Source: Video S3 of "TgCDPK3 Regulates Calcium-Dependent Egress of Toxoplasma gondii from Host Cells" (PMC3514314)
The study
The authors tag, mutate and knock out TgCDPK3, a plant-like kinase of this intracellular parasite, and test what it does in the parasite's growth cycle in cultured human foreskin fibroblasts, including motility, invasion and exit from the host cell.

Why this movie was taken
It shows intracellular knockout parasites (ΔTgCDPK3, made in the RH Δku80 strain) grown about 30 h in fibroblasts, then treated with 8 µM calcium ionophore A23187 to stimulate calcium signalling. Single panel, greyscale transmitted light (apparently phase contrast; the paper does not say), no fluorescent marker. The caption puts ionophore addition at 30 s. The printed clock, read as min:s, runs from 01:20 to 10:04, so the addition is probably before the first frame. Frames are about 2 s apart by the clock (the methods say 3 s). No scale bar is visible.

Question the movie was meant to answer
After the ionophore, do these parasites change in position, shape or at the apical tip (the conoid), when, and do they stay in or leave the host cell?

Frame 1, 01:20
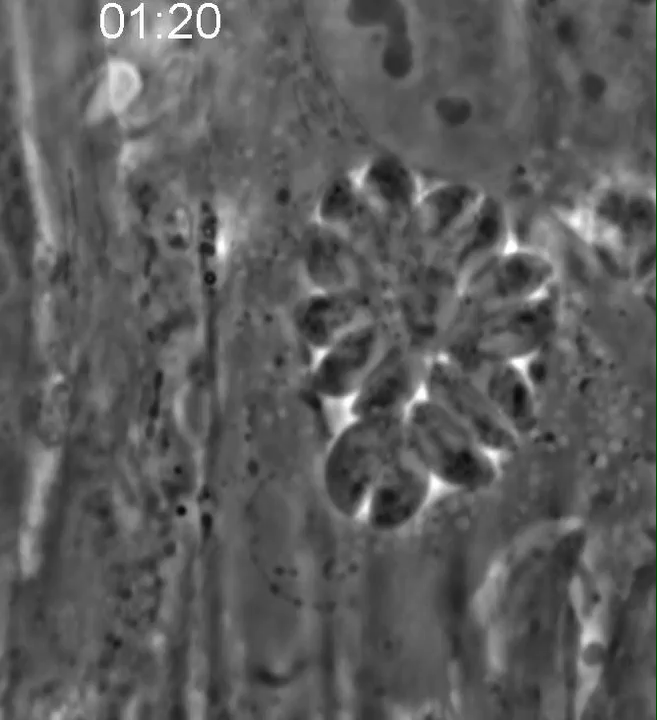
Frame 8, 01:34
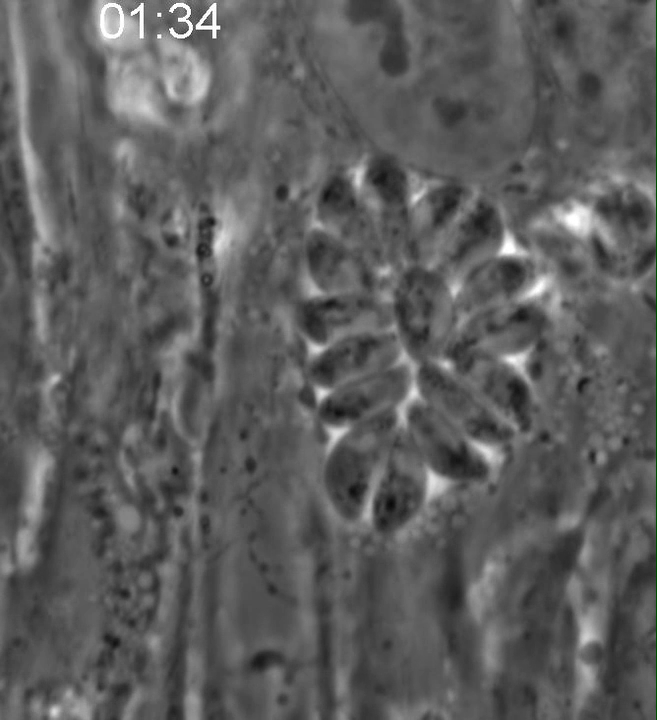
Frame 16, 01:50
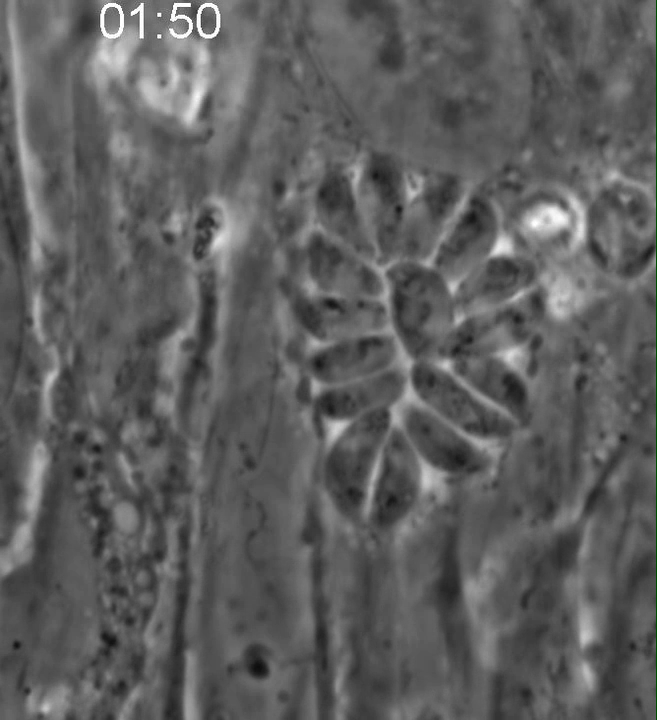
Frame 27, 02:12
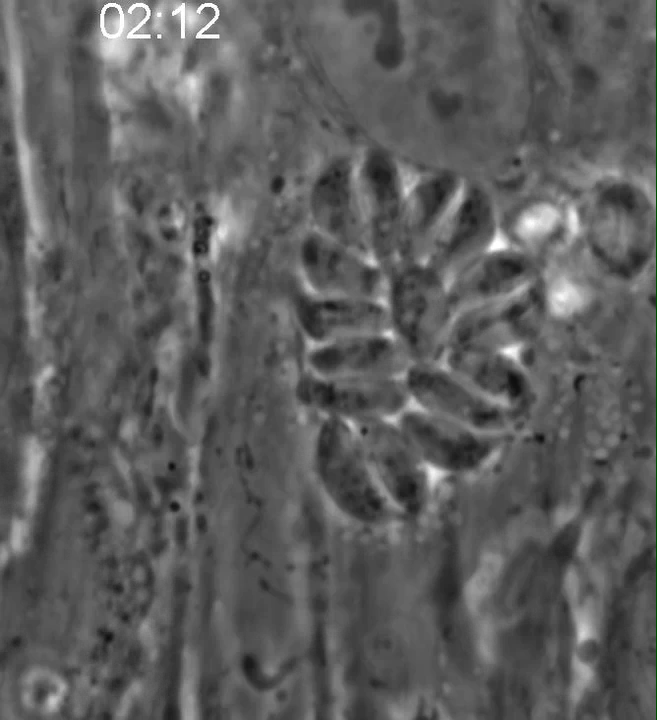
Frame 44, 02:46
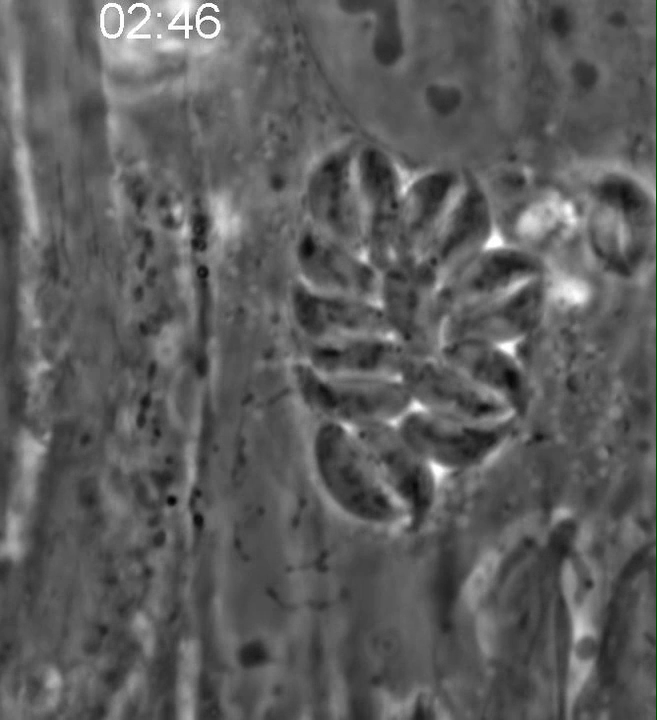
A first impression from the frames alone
Two of about 16 knockout parasites turn together about 100 s after ionophore, then stop. Seen: at 02:04 the cleft between the two points toward the rosette centre; by 02:12 it has swung by about 30-35° and it keeps that tilt afterwards. The phase-bright wedge on one side of the pair closes and one opens on the other side, which a real displacement would produce and focus alone would not easily explain. Inference: one short motor burst in one or two parasites, or elastic release of packed cells. Either way the response is local, brief and not shared by sister parasites given the same ionophore, so without TgCDPK3 the motor may fire but fail to stay on or to spread.

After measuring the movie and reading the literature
Knockout parasites shuffle once inside their vacuole
In one vacuole filmed after a calcium drug, one pair of mutant Toxoplasma parasites swung by about 40 degrees within about 18 seconds while neighbours on one side shifted too; the cause is untested, and the paper already says that these mutants 'slightly rearranged' without escaping.

What cannot be tested comes first. This is one event in one vacuole, with no vehicle control, no identified pre-drug footage, no z-stack and no motor or calcium readout. The cause is therefore open.

The movie shows a flat rosette of knockout Toxoplasma after calcium ionophore. The first reader saw the two parasites at its lower edge swing near clock 02:04-02:12 and stop. The swing is real. The cleft between them stands at 102-104 degrees over frames 11-21, falls to 80 by frame 25 and 60 by frame 30, and then mostly stays. The microscope was refocused at frames 26-27, but about half of the turn comes earlier, frame by frame. Over frames 20-25, five of six other tracked clefts changed by 4 degrees or less; the sixth changed by 14 with a weak fit. Against this, the same tracker gave false or unclear turns in other clefts during focus drift in frames 1-16, and the fit weakened during the turn.

The claim that sisters did not respond is partly wrong. Flow and block matching show the adjacent left-row parasites shifting in the same seconds, above the top of the rosette and background. The lowest two go from tilted to horizontal, a drift already under way by frame 10. So one sector of a packed rosette rearranged.

Brief motility pushing neighbours and passive release of packing both fit. None of five other movies showed a demonstrated equal turn, but only three were examined closely and by eye. In the cytochalasin-treated knockout no clear turn was seen in 16 frames taken 10 s apart, a weak negative. In the egressing movie parasites shift inside vacuoles just before leaving, so such shifting is not special to the knockout. A role for TgCDPK3 in keeping the motor on is speculation here.

The paper covers the event in general terms: knockouts 'slightly rearranged and extended conoids only within a limited space', citing this video. Fig 3G shows this vacuole before and after, the pair tilted in the second panel, without angle or time course. The other two opened papers concern motility initiation outside cells and egress mutants. Only the measurements are new.

Two cautions: Fig 3G labels a frame-1-like view 00:00 while the movie prints 01:20, so '100 s after ionophore' is uncertain; and files S1 and S2 appear swapped relative to Fig 3F.

Verdict: real, ordinary, already noted; low interest.

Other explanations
(a) Passive release of packing, swelling or host-cell contraction: about 0.35. For: left-row parasites already drifting from frame 10 and adjacent parasites shift together. Against: about 22 deg in about 8 s, local, low background flow.
(b) Focus only: about 0.07. For: slow focus drift to frame 25, refocus at 26-27, and apparent turns of other clefts under focus drift in frames 1-16. Against: half the swing precedes the refocus and is smooth; 5 of 6 other clefts stay within 4 deg over the same frames; the tilt is still there at frames 67-70, where focus looks, by eye, like that before the turn.
(c) Other or mixed causes: about 0.13.
Crossing these: spontaneous motion unrelated to the drug cannot be excluded (no pre-drug frames identified). The first reader's idea, that the motor fires but does not stay on or spread without TgCDPK3, is a narrow subset of the motility reading (about 0.08). Against it: neighbours did move, there is no motor or calcium readout, and the paper finds a defect in PVM permeabilization and microneme secretion.

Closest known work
Nearest: PMC3514314 (source; opened, passages and Fig 3). Same vacuole, same event in general words; left as new here are only the angle, speed and neighbours' shift.
PMC4636360 (opened, passages): TgCDPK3 phosphorylates MyoA and aids initiation of motility; measured in extracellular mutants after a buffer switch, not turning inside vacuoles.
PMC3510250 (opened, passages): TgCDPK3 mutants/knockout defective in ionophore egress; passages read do not describe intravacuolar turning.
PMC6372287, PMC5477499 (abstracts only): actin and myosins in intravacuolar cell-cell communication; a possible reason for neighbours moving together, not this event.
PMC9624417 (abstract only): delayed ionophore egress in CDPK3 knockout.

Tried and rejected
Seven-cleft ridge tracker: jumped between edges when focus changed (T1 and L3 over frames 1-16; B reads -5 deg at frames 165 and 195), so it is used only for frames 20-25. Flow time series: at frames 22-25 bottom 14.6, left 8.7, top 2.4, background 2.6, in line with the turn; but left was 21.3 at frames 4-7 (unexplained, probably focus or flow error), and all regions rise at refocus steps (25-28, 70-73), so it cannot date events alone. Block matching is noisy: isolated 10-16 px shifts also occur in 10->15 and 15->20. Pure focus artefact is unlikely for frames 21-25. Fig 3G could not be matched numerically. PLP1/PVM and calcium-reporter searches returned no abstract describing such a turn.

